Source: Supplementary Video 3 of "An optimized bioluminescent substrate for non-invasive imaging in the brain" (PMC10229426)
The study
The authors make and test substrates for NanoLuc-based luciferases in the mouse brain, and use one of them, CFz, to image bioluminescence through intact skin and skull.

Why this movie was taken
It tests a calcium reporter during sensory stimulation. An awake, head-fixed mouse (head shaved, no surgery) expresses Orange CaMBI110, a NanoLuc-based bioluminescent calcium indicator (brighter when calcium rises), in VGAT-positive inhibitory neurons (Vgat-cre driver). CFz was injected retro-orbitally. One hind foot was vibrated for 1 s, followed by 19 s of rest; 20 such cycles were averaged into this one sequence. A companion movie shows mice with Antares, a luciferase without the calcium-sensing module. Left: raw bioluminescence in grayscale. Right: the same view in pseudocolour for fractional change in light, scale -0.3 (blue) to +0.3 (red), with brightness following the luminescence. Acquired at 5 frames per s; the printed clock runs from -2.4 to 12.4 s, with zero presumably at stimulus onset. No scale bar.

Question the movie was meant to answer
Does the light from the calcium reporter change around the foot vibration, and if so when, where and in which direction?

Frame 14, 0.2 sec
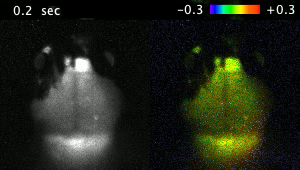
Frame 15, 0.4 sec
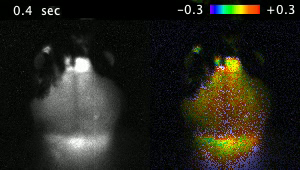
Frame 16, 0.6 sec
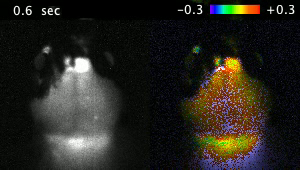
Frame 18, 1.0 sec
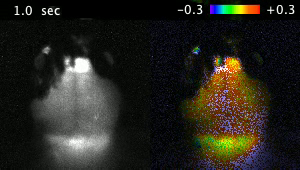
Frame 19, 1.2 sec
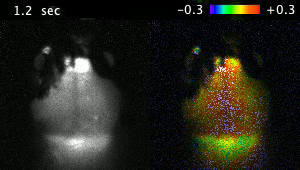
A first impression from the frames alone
A fast, bilateral rise in inhibitory-neuron light with no contralateral hindlimb focus. Frames: cortical light is up about 5% at 0.2 s and 17% at 0.4 s, holds near +0.2 from 0.6 to 1.0 s, and falls to about +0.05 by 1.8-2.0 s. The two hindlimb regions differ by at most about 3 points. Known: one foot should drive opposite somatosensory cortex most strongly. Per the notes, the sensor-free Antares companion has no comparable fast cortical wave. Inference: the pooled signal is probably interneuron calcium recruited by startle, arousal or movement, with any touch map hidden beneath it or blurred by scatter through skull and skin. This mouse moves by 0.4 s, so part of the midline gain may be displacement.

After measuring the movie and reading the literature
Foot buzz brightens both brain halves, as published
When one hind foot is buzzed, light from a calcium reporter in inhibitory neurons rises quickly over both halves of the mouse brain; the authors already report this and suggest general arousal as the cause, and the movie adds only that a small stray-light step and some movement contaminate its first moments and edges.

Inhibitory neurons across the mouse cortex probably raise their calcium together when one hind foot is vibrated, rather than mainly opposite the foot. Three tests needed to prove the cause cannot be run here: a calcium-insensitive sensor, trials sorted by movement or pupil, and left against right foot. The light change is seen; calcium and arousal are inferred.

The movie is one mouse, averaged over 20 cycles. Cortical light rises 4% at 0.2 s, 15% at 0.4 s and about 19% at 0.6-1.0 s, and falls to 3% by 1.8-2.0 s. All 40 of 40 cortical blocks rise beyond 4 SD. The midline rises most; posterior cortex is not a second maximum. The hindlimb regions differ by 1 point on average and 2.6 at most. Injected foci show that 3% would be found and 0.8% missed. The paper cites 1.6% against 0.8% for local contralateral and ipsilateral responses, so a normal touch map could lie hidden.

Several measurements count against a clean reading. The empty field brightens by 2 grey levels in exactly the five stimulus frames, perhaps light or electrical pickup from the vibrator. It makes up about half of the 0.2 s rise, so onset is secure only by 0.4 s. Even if all of the 0.2 s rise were stray light, hindlimb and midline would keep 17-23%. Eyes and cerebellar edge shift by up to 0.9 and 0.6 pixel. A 1 pixel shift alters most regions by at most 3.3%, but lateral cortex by up to 9.7%, so its rise is unsafe. Two of seven regions are already raised at clock 0.0.

In 1 of 1 Antares movie the cortex is flat at 0.2-0.8 s, which favours calcium over blood supply. That movie has no such background step and moves later, so it is imperfectly matched.

The paper has all the essentials. It plots the early peak in 3 of 3 CaMBI mice, compares them with 3 Antares mice (P=0.029; Fig. 4d,e), calls the bilateral pattern unexpected, proposes pancortical arousal, and finds much smaller responses under anaesthesia (Extended Data Fig. 10). A two-sided peak of about 5% remains there, so arousal may not explain everything. Extended Data Fig. 9 shows the slow sensor-free response. Methods describe no motion registration. Cortex-wide VIP recruitment by salient events is known from two-photon imaging (PMC9683790).

Verdict: real, already reported with the same explanation. Calcium about 80%, arousal or movement as its main driver about 65%. Only the stray-light and movement caveat is added.

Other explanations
1. Stray light or electrical offset from the vibrator as main cause (under 5%). For: stimulus-locked step of about 2 levels, about half of the 0.2 s value. Against: worst-case removal leaves 17-23% in hindlimb and midline; 40 of 40 blocks still up at frame 19 when the step is over.
2. Movement or posture (about 10% as main cause; likely contributor laterally, at the bulb rim and neck). For: displacement up to 0.9 px; a 1 px shift could give most of the lateral rise. Against: at most 3.3% elsewhere. Tilt-like gain is not excluded.
3. Early blood or substrate supply (about 5%). For: the later wave is also midline-weighted in both movies. Against: no Antares change until about 0.8-1.0 s.
4. Contralateral touch response blurred by scatter (about 5% as main source). Against: no hindlimb focus of 3% or more. For: a 1% focus would be missed.
5. Bilateral evoked response not needing arousal (about 10-15%). For: small peak on both sides under anaesthesia. Against: its wide error bands and far smaller size.

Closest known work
Nearest: PMC10229426 (source, opened): same movie, finding and interpretation. Left as new: only the technical caveat of a stimulus-locked background step and movement.
PMC9683790 (opened in passages): reward and air-puff punishment rapidly activate most VIP interneurons across dorsal cortex; similar global interneuron recruitment, but single cells, one subtype and a task.
PMC9270435 (opened in passages): footshock raises BRIC bioluminescence in the amygdala of awake mice; the BREP control shows a small response put down to motion or blood flow. Different site and sensor.
PMC12791009 (opened in passages): CaBLAM reports vibrissa-evoked calcium in awake mice at cell level; no pan-cortical claim in the passages read.
PMC6510533 (abstract only): bilateral cortical fluctuations, strongest near the midline, shape evoked responses; different stimulus and cells.

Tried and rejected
Stray light as sole cause: rejected by far-field and worst-case subtraction. Rigid displacement: at most 0.3% of mean gain in frames 14-18 by gradient regression, and at most 3.3% for a 1 px shift outside lateral regions; not rejected laterally. Gain/offset regression: its split is too poorly constrained to use, and it went against a purely multiplicative change. Scalp-spot tracking: too noisy. Antares hindlimb: saturated (18 usable pixels left, 0 right), so midline and posterior pixels were used. Hidden unilateral focus: sought, with injected foci as positive control. Video 1 not opened: no stimulus.

